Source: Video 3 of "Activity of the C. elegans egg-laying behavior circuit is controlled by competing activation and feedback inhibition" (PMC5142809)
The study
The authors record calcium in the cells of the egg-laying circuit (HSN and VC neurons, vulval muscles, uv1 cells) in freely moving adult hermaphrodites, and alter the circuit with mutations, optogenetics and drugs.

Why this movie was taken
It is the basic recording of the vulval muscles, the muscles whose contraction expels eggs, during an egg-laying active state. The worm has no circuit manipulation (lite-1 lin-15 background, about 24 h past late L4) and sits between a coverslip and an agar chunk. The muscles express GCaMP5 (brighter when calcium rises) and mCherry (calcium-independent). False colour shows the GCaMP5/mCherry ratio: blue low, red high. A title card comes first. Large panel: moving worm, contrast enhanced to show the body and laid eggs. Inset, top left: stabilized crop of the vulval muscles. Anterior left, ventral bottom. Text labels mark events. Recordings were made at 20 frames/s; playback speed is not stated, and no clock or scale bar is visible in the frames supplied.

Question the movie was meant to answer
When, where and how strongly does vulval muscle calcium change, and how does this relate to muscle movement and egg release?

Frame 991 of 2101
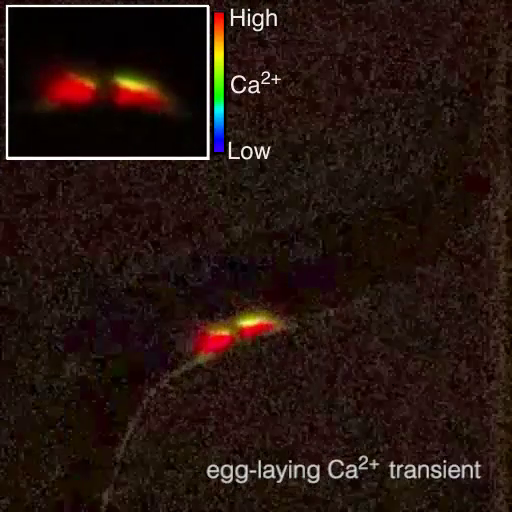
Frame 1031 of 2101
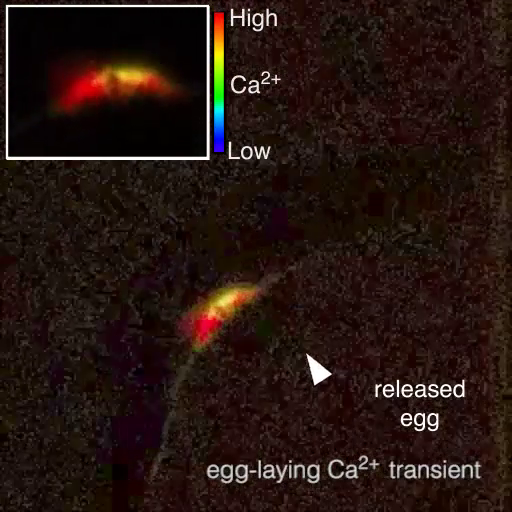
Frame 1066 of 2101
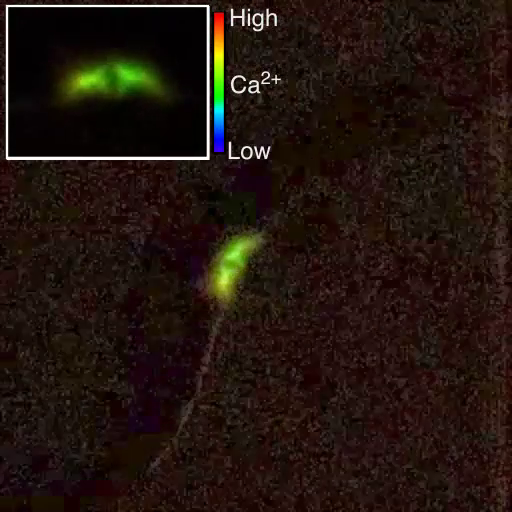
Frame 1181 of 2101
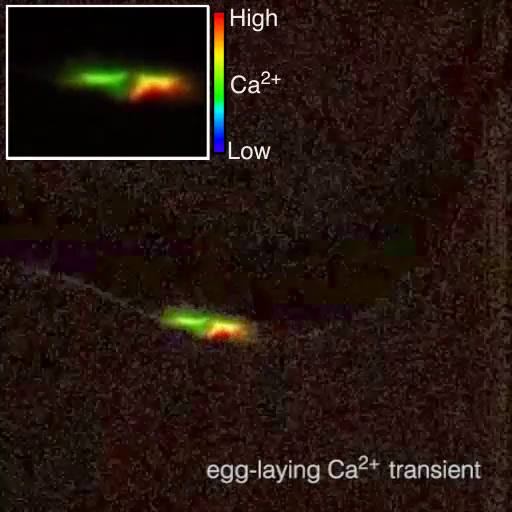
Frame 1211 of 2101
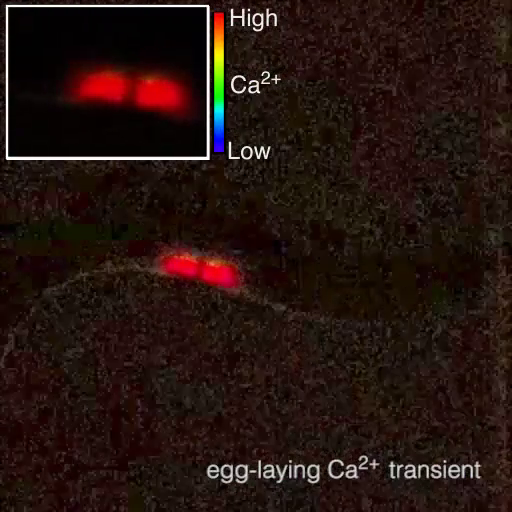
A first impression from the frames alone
The delay between the two muscle groups seems to grow with each laying contraction, ending in a transient that does not cross. In the first laying contraction the posterior group catches up with the anterior within about a dozen frames. In the second the posterior is high while the anterior is still near mid-scale (1181), and both are saturated ventrally by 1200. In the third the anterior lags for about 45 frames. The last posterior transient (about 1985-2030) barely involves the anterior group. The two groups are reported not to be physically connected (PMC6363226), so a growing lag could report waning shared HSN or VC drive, or less mechanical triggering across the slit as the uterus empties. Failure to spread would then be the end point of a gradual loss of synchrony. This is inference from three contractions, and the first has the opposite leader.

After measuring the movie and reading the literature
Two egg-laying muscle groups swap which fires first
In one worm, the front half of the egg-laying muscle rose first in the first of three egg-laying contractions and the back half rose first in the other two; the half-rise delay did get longer over those three, but this does not show that coordination wears out as eggs are laid.

The vulval muscles form an anterior and a posterior set on either side of the slit, and eggs emerge when both contract. The first reader saw the delay between the sets grow over three laying contractions and suggested a gradual loss of synchrony.

The three-event ordering is present. Timing each side's half-rise gives lags of -7 frames (anterior first), +22 and +46 (posterior first), stable over 24 analysis settings. Several measurements count against a steady trend. At 0.90 of the colour scale the lags are -10, +6 and +21; at 0.95 they are -11, +10 and +13. Both measurable twitches before the first egg have anterior leads with medians of 19 and 15 frames, longer than the first laying contraction, although their ranges overlap it. The opening twitch was already one-sided. The late weak transient has a lag of about 4 frames, and the anterior side rises to about 60% of the posterior. The second and third contractions saturate both sides and are labelled two eggs each, which does not look like failing coordination.

In two of three laying contractions the posterior side shows its own small peak and dip before the joint rise. My preferred reading, inferred and at about 50%, is a posterior-only twitch that merges into the laying transient. In five of five events with a measurable onset, the anterior half-rise lies within 15 frames of a minimum of muscle orientation, while the posterior ranges from +19 to -61. This association is weak evidence: the window was chosen afterwards, several minima carry no transient, the anterior also drifts earlier, and no shift test was run.

The third contraction follows what looks like backward crawling, unlike the second, so their lags are not directly comparable. Bend speed does not explain the difference.

This is a case of a known kind. Li et al. describe single twitches, simultaneous doubles and delayed doubles, with a mean wild-type peak delay of ~100 ms and ~800 ms in mutants lacking vm2 arms. PMC6363226 finds most transients confined to one or both vm1 cells. The source paper says HSNs coordinate the two sides; the figures opened show the muscles as a whole, and Figs 3, 5, 6 and 7 were not opened.

What is left is a change of leader after the first egg in one worm. Chance, crawling direction and egg position are all untested. Separate raw anterior and posterior traces over many active states, with crawling direction and egg position recorded, would decide.

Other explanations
1. Waning HSN/VC drive (first reader; about 10%). For: HSN loss or missing vm2 arms gives asynchronous A/P activity; half-rise lag rises over 3 of 3 contractions. Against: E2 and E3 saturate both sides and are labelled two eggs each, versus one for E1; 2 of 2 measurable earlier twitches have median lags longer than E1; T4 lag is only +4; the leader changes. Needed test, not possible here: HSN or VC activity in the same worm, or silencing.

2. Egg position or stretch (about 15%). For: the leader changes after the first egg; the paper proposes stretch can excite the muscles. Against: no direct evidence; eggs inside the uterus are not visible. Needed test, not possible here: eggs on each side before each contraction.

3. Locomotor context alone (about 15%). For: E3 and T4 start near a change of crawling direction (2 of 3 posterior-led events). Against: E2 is posterior-led in forward crawling (1 of 3). Needed test: many events sorted by direction.

4. Display or segmentation artefact (about 5%). For: the display saturates, frames are sampled every 4th, the trend flattens at 0.95 of the scale. Against: order of half-rise lags unchanged in 24 of 24 settings' ranges and visible by eye.

Chance ordering of three events is the remainder and cannot be excluded.

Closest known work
Nearest: PMC3601818 (Li et al. 2013; opened by passages). It scores single A or P transients, simultaneous doubles and delayed doubles within a body bend. Wild-type mean A/P delay is ~100 ms, rising to ~800 ms in vm2-arm mutants, where asynchronous starts occasionally still release eggs. Same: one-sided twitches and A/P delay. Differs: it reports peak-to-peak delay, with merged peaks scored as 0; here half-rise is measured. What is left as new: the order of leaders and delays across one active state in one worm without circuit manipulation (1 A-led then 2 P-led contractions).

PMC6363226 (opened by passages): most transients are in one or both vm1 cells only; egg release needs vm1 and vm2; A and P groups are not physically connected except through HSN synapses on both. No A/P lag trend in the passages read.

PMC5142809 (source, opened): A/P coordination needs HSN; no lag plotted in the parts read.

PMC12633729 (opened by keyword): muscle amplitudes and peak-to-release lag; no A/P trend in the passages read.

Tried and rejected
Slower bend explains the longer third lag: rejected; orientation maximum to minimum takes 104 frames for E2 and 76 for E3.

Depth of ventral relaxation as a switch for posterior lead: weak; the bend proxy is lower before E2 and E3 (-8, -12) than before T2, T3, E1 (-5, -4, -2), but T4 is posterior-led near +25, and the proxy's baseline shifts late in the movie.

Automatic crawling direction: not used, because the proxy drifts by about +30 after E2; direction was read by eye.

Not run: a circular-shift test of A half-rise against orientation minima, and VC4/VC5 displacement in Video 2 (viewed only).

Literature coverage is limited: searches did not return later work on muscle stretch feedback.

